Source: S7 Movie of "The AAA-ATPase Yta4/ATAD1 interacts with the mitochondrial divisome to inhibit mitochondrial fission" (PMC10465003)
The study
The authors work in the fission yeast Schizosaccharomyces pombe and ask whether Yta4, an AAA-ATPase of the mitochondrial outer membrane (homolog of budding yeast Msp1 and human ATAD1, known for clearing mistargeted tail-anchored proteins), has a role in mitochondrial shape and dynamics.

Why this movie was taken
It is one of a set of four comparing wild-type and yta4-deleted (yta4Δ) cells, each with 0 or 0.5 μM FCCP, an uncoupler of mitochondrial oxidative phosphorylation. This one shows yta4Δ cells with 0.5 μM FCCP. Mitochondria are marked by Sdh2-mCherry, described as a mitochondrial matrix protein, shown in greyscale in a single panel; cell outlines are not marked. Living cells were held on a coated coverslip in a flow chamber and imaged by spinning-disk confocal immediately after the drug was added. Frames appear to be maximum projections (the related figure's are; 11 planes, 0.5 μm apart), one per minute, with a printed clock from 0 to 17 min. No scale bar is visible in the frames supplied.

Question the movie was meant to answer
Does the form or number of mitochondria in yta4Δ cells change over time in a low dose of FCCP, and if so, how and when?

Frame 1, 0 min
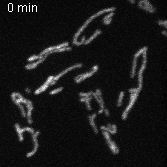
Each of these fission yeast cells keeps its mitochondria as a few long tubules, a form set by the balance between fusion and division. In other work on this species, the dynamin Dnm1 cuts the tubules, fusion GTPases rejoin them, and microtubules hold them along the cell's long axis. Yta4, normally anchored in the outer membrane where the division machinery assembles, is missing here. FCCP carries protons across the inner membrane and dissipates the potential that drives ATP synthesis and protein import; in many cells such stress shifts the balance toward fragmentation. The test is whether a low dose does so without Yta4, and how soon.

At the start the mitochondria are still mostly tubular. Sdh2-mCherry, a complex II subunit on the matrix side of the inner membrane, fills long, smooth tubules, several in roughly parallel pairs, others hooked back at what are probably cell ends or branched. A few short rods lie apart, so some separate mitochondria exist already, although projection can make crossing tubules look joined, and unmarked cell outlines make counts per cell uncertain. There is no widespread breakdown into spheres. Sdh2 reports mitochondrial shape, not membrane potential, so this frame cannot show whether uncoupling has begun.

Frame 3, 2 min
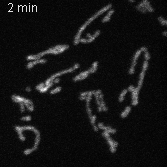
Mitochondria in the yta4Δ cells have begun to come apart locally within two minutes, while most of the network stays tubular. In the cell with the long hooked tubule, the lower end is continuous at 1 min and a separate short rod at 2 min, as expected if the tubule was cut. In the lower-left cell, a tubule tip narrows off by 1 min and lies clearly apart by 2 min. A small piece also separates beside the central long tubule, though there overlapping tubules may simply have slid apart.

Joining probably continues too: two tubules end to end in a lower cell look continuous by 1 min and remain so, although projection cannot prove their membranes fused. Dnm1-driven division without Yta4 is the likely cause of the cuts, but Dnm1 is not imaged. So few events, so early, could be ordinary turnover or the first response to FCCP; a sustained rise in fragments would favour the drug.

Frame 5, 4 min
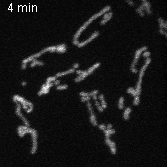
The yta4Δ mitochondria are now dividing and apparently rejoining on a one-minute scale, so the network is being remodelled rather than simply dismantled. The clearest breakage is in the hooked tubule: by 3 min it has come apart at and below its bend into two arms with two short pieces between them. By 4 min the lower arm again reaches toward the bend, probably by rejoining one piece, while a rounded fragment remains separate. The rod freed from its lower end at 2 min stays apart, as does its neighbour, which was already separate at the start. In the lower cell, one arm comes off its crossbar by 3 min.

In the lower-left group, the detached rod lengthens to meet the curved tubule by 3 min, and by 4 min a continuous strand bridges the upper and lower mitochondria; overlap could mimic this fusion. The central tubule's tip has become a bead on a narrow waist, perhaps a site of constriction but not a completed cut.

In other cells, inner-membrane fusion is sensitive to loss of potential, so genuine rejoining would suggest that uncoupling is still partial. More cuts favour a drug response, but without the untreated comparison this remains provisional.

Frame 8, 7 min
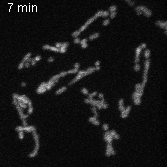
Several yta4Δ cells show a burst of division between 5 and 6 min, but pieces are already being rejoined. In the uppermost cell, the long U-shaped mitochondrion is continuous at 5 min. By 6 min it is beaded around its bend, and its clearest gap lies part-way along the upper arm. By 7 min that gap has closed, while the lower arm is in short pieces and the hooked end in beads. The neighbouring cell's long tubule sheds a bead and parts mid-length by 6 min; its halves then draw well apart, so this is a real cut rather than a dim stretch.

The central tubule gains a connection instead: its outer part bends to meet the neighbouring cluster by 6 min and the two remain continuous at 7 min, probably by fusion, though projected contact could look the same. The two free rods beside the hooked mitochondrion now touch, though they may only overlap. The lower-left mitochondria remain long, so cells respond unevenly.

The number of separate mitochondria across the field has hardly changed from the start, so this burst is not yet a net loss of the network. Dnm1 is the likely cutter, though it is not imaged, and whatever makes the cuts does not require Yta4. Uncoupling may be adding cuts, but these few breaks cannot show that by themselves.

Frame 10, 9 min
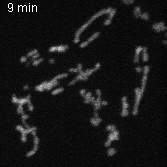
The yta4Δ mitochondria are still cycling between division and apparent fusion. In the uppermost cell, the pieces form a U by 8 min, still beaded, apart from a short rod near the hooked end. By 9 min that rod appears to have rejoined, but the U has parted near its bend, freeing the lower arm as one rod rather than several pieces. Such recovery is hard to explain by overlap alone and suggests that some cells can still fuse. In yeast, inner-membrane fusion needs the membrane potential and outer-membrane fusion does not [PMC3500310], so if the matrices have truly joined, uncoupling in these cells is incomplete.

Elsewhere cuts continue. The central tubule, joined to the neighbouring cluster through 8 min, is severed by 9 min and leaves a short stub on that cluster. A rounded fragment leaves the bottom cell's cluster, and the upper-left tubule breaks into a bead and short rods. In the hooked mitochondrion, a bead seems to join the bend while the opposite arm loses its tip. The lower-left bridge turns thin and beaded, perhaps constricting.

Fission without Yta4 therefore remains active, but fragmentation is uneven and partly reversible.

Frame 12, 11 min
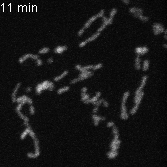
The yta4Δ mitochondria are exchanging pieces rather than simply accumulating fragments: several rejoin while others are cut. In the uppermost cell, the free lower arm reaches the hooked end by 11 min and forms one long tubule. The former bend stays parted, and the upper arm keeps at most a narrow link to the hooked end. In the upper-left cell, the bead and short rods become a smooth arch, but the bright rod beside them appears to split in two.

Cuts persist: the left central tubule loses its thin extension as a separate rod, and its remaining body compacts. The hooked mitochondrion becomes a short bar and rods, its long lower tubule ending farther away. The bottom cell's round fragment merges back by 10 min, at least in projection.

The lower-left bridge becomes smoother, so the constriction I suggested did not lead to a cut. Fusion capacity probably survives this low FCCP dose, with division continuing alongside it without Yta4.

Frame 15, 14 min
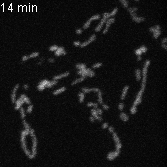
Division and rejoining now run side by side within what are probably single yta4Δ cells. In the cell with the formerly hooked mitochondrion, a freed short rod meets the long tubule end to end by 13 min, and by 14 min the two form one smooth strand. Meanwhile, the tubule beside it sheds its lower end by 13 min and is a rod and two rounded fragments by 14 min. A cell-wide loss of potential strong enough to stop inner-membrane fusion would not easily allow both, if the smooth strand is one matrix. In the upper-left cell, the arch reaches the bright pieces in an almost continuous line at 12 min, then lies well apart from them by 13 min.

In the lower-left cell, a side branch lengthens and meets the hooked tip, closing a ring by 13 min that persists at 14 min, probably by fusion, though projected contact could look similar. The bridge above the ring, by contrast, thins to a faint link.

The uppermost cell's long tubule parts at 12 min, looks continuous at 13 min and is divided again at 14 min, so its rejoining did not last; a bead cut from the upper arm stays free throughout. Cuts also free a rod from the central cluster and a bead from the bottom tubule. Fragments are increasing in some cells, but there is still no uniform collapse.

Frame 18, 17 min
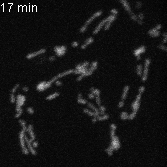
Division and rejoining are still active in the yta4Δ cells at 17 min, and their mitochondria remain mixed rods, beads, clumps and tubules rather than uniform fragments. The loose rod between the two central clusters bridges them as one thin strand by 17 min, probably by fusing at both ends, though projected contact could look the same.

In the formerly hooked mitochondrion, the long tubule picks up the rounded fragment at its lower end by 16 min, then parts mid-length by 17 min. The lower-left cell's long-lived bridge, already a faint link, is severed by 15 min and the gap is wide at 16 min, when the ring also starts to lose its simple outline; by 17 min it has opened into strands and a bead. The uppermost cell's upper arm regains its bead by 15 min while the lower arm sheds one by 17 min. Separate pieces are most numerous at about 15 min and slightly fewer at the end, so the rise in fragments was not sustained everywhere.

Division therefore does not need Yta4, and fusion probably survives this dose. Whether losing Yta4 speeds or slows division requires the companion movies.

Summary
Fission yeast mitochondria are tubules whose form depends on division, fusion and attachment along the cell. In other work, Dnm1 cuts them and fusion GTPases rejoin them. FCCP lowers the inner-membrane potential, which can weaken inner-membrane fusion [PMC3500310] and favour division. These cells lack Yta4.

At 0 min, Sdh2-mCherry fills mostly long tubules. Cuts appear by 2 min, and the hooked tubule breaks at and below its bend at 3 min. Between 5 and 7 min, long tubules in the upper cells break, but the uppermost regains a U by 8 min before parting again by 9 min. The central tubule joins the neighbouring cluster from 6 to 8 min, is severed from it at 9 min and loses its extension as a free rod by 11 min; that rod bridges the two clusters by 17 min. From 9 to 17 min, separation and probable fusion alternate, often within what looks like the same cell. The lower-left bridge lasts until 14 min and is cut by 15 min.

The cells end with more rods, beads and compact clumps than at the start, but without uniform collapse. Division clearly does not require Yta4, and fusion probably continues.

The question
The movie answers partly. Within yta4Δ cells, yes: mitochondria change from mainly long tubules (0 min) to a mixture of shorter tubules, rods, beads and clumps (17 min). Separate objects number about 16 for the first 8 min, when cuts and rejoining roughly balance, then rise from about 9 min to a peak near 30 at 15 min and about 25 at the end. Overlap makes every number uncertain. So individual cuts begin by 2–3 min, but net fragmentation comes after 8–9 min and is gradual, uneven and partly reversible.

The companion movies help. Untreated yta4Δ mitochondria also divide and rejoin, but their number shows no lasting rise and they stay tubular; wild-type cells in the same FCCP dose also show no such rise when dimming is allowed for, and end as long tubules and loops. This fits a fragmenting effect of FCCP that is stronger without Yta4. With one field per condition it is not proof, and division and fusion still need counting per cell.

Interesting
1. Compact bright mitochondria stand out by 11–17 min in the upper-left, central-left and formerly hooked cells. The central-left body was bright from the start and the upper-left clump forms by 4–5 min; the hooked cell's bar is the clearest new one, growing from about 2 to 3 times the typical mitochondrial brightness by 11 min. Cut tubules may retract or lose microtubule attachment; losing the linker Mmb1 does aggregate mitochondria [PMC4457142]. The cause here is a guess. Image microtubules alongside mitochondria, and test cells lacking Mmb1.

2. Bends may be weak points: the hooked mitochondrion breaks at and below its bend at 3 min, and the uppermost is beaded at its bend at 6 min and parts there by 9 min. Yet the uppermost's first clear gap, at 6 min, is along its upper arm, so the link is weak. Bends may concentrate strain, or mark sites where Dnm1 or ER contacts gather. Image tagged Dnm1 and ER, and compare bent with straight segments.

3. The short rod beneath the central-left tubule keeps nearly the same length throughout and never visibly joins a neighbour for long, while the others are remodelled. It may have too little potential to fuse, or may simply lie too far away or in another cell. Confidence is low. Combine a potential-sensitive dye with photoactivated matrix protein and a cell-outline marker to test fusion directly.

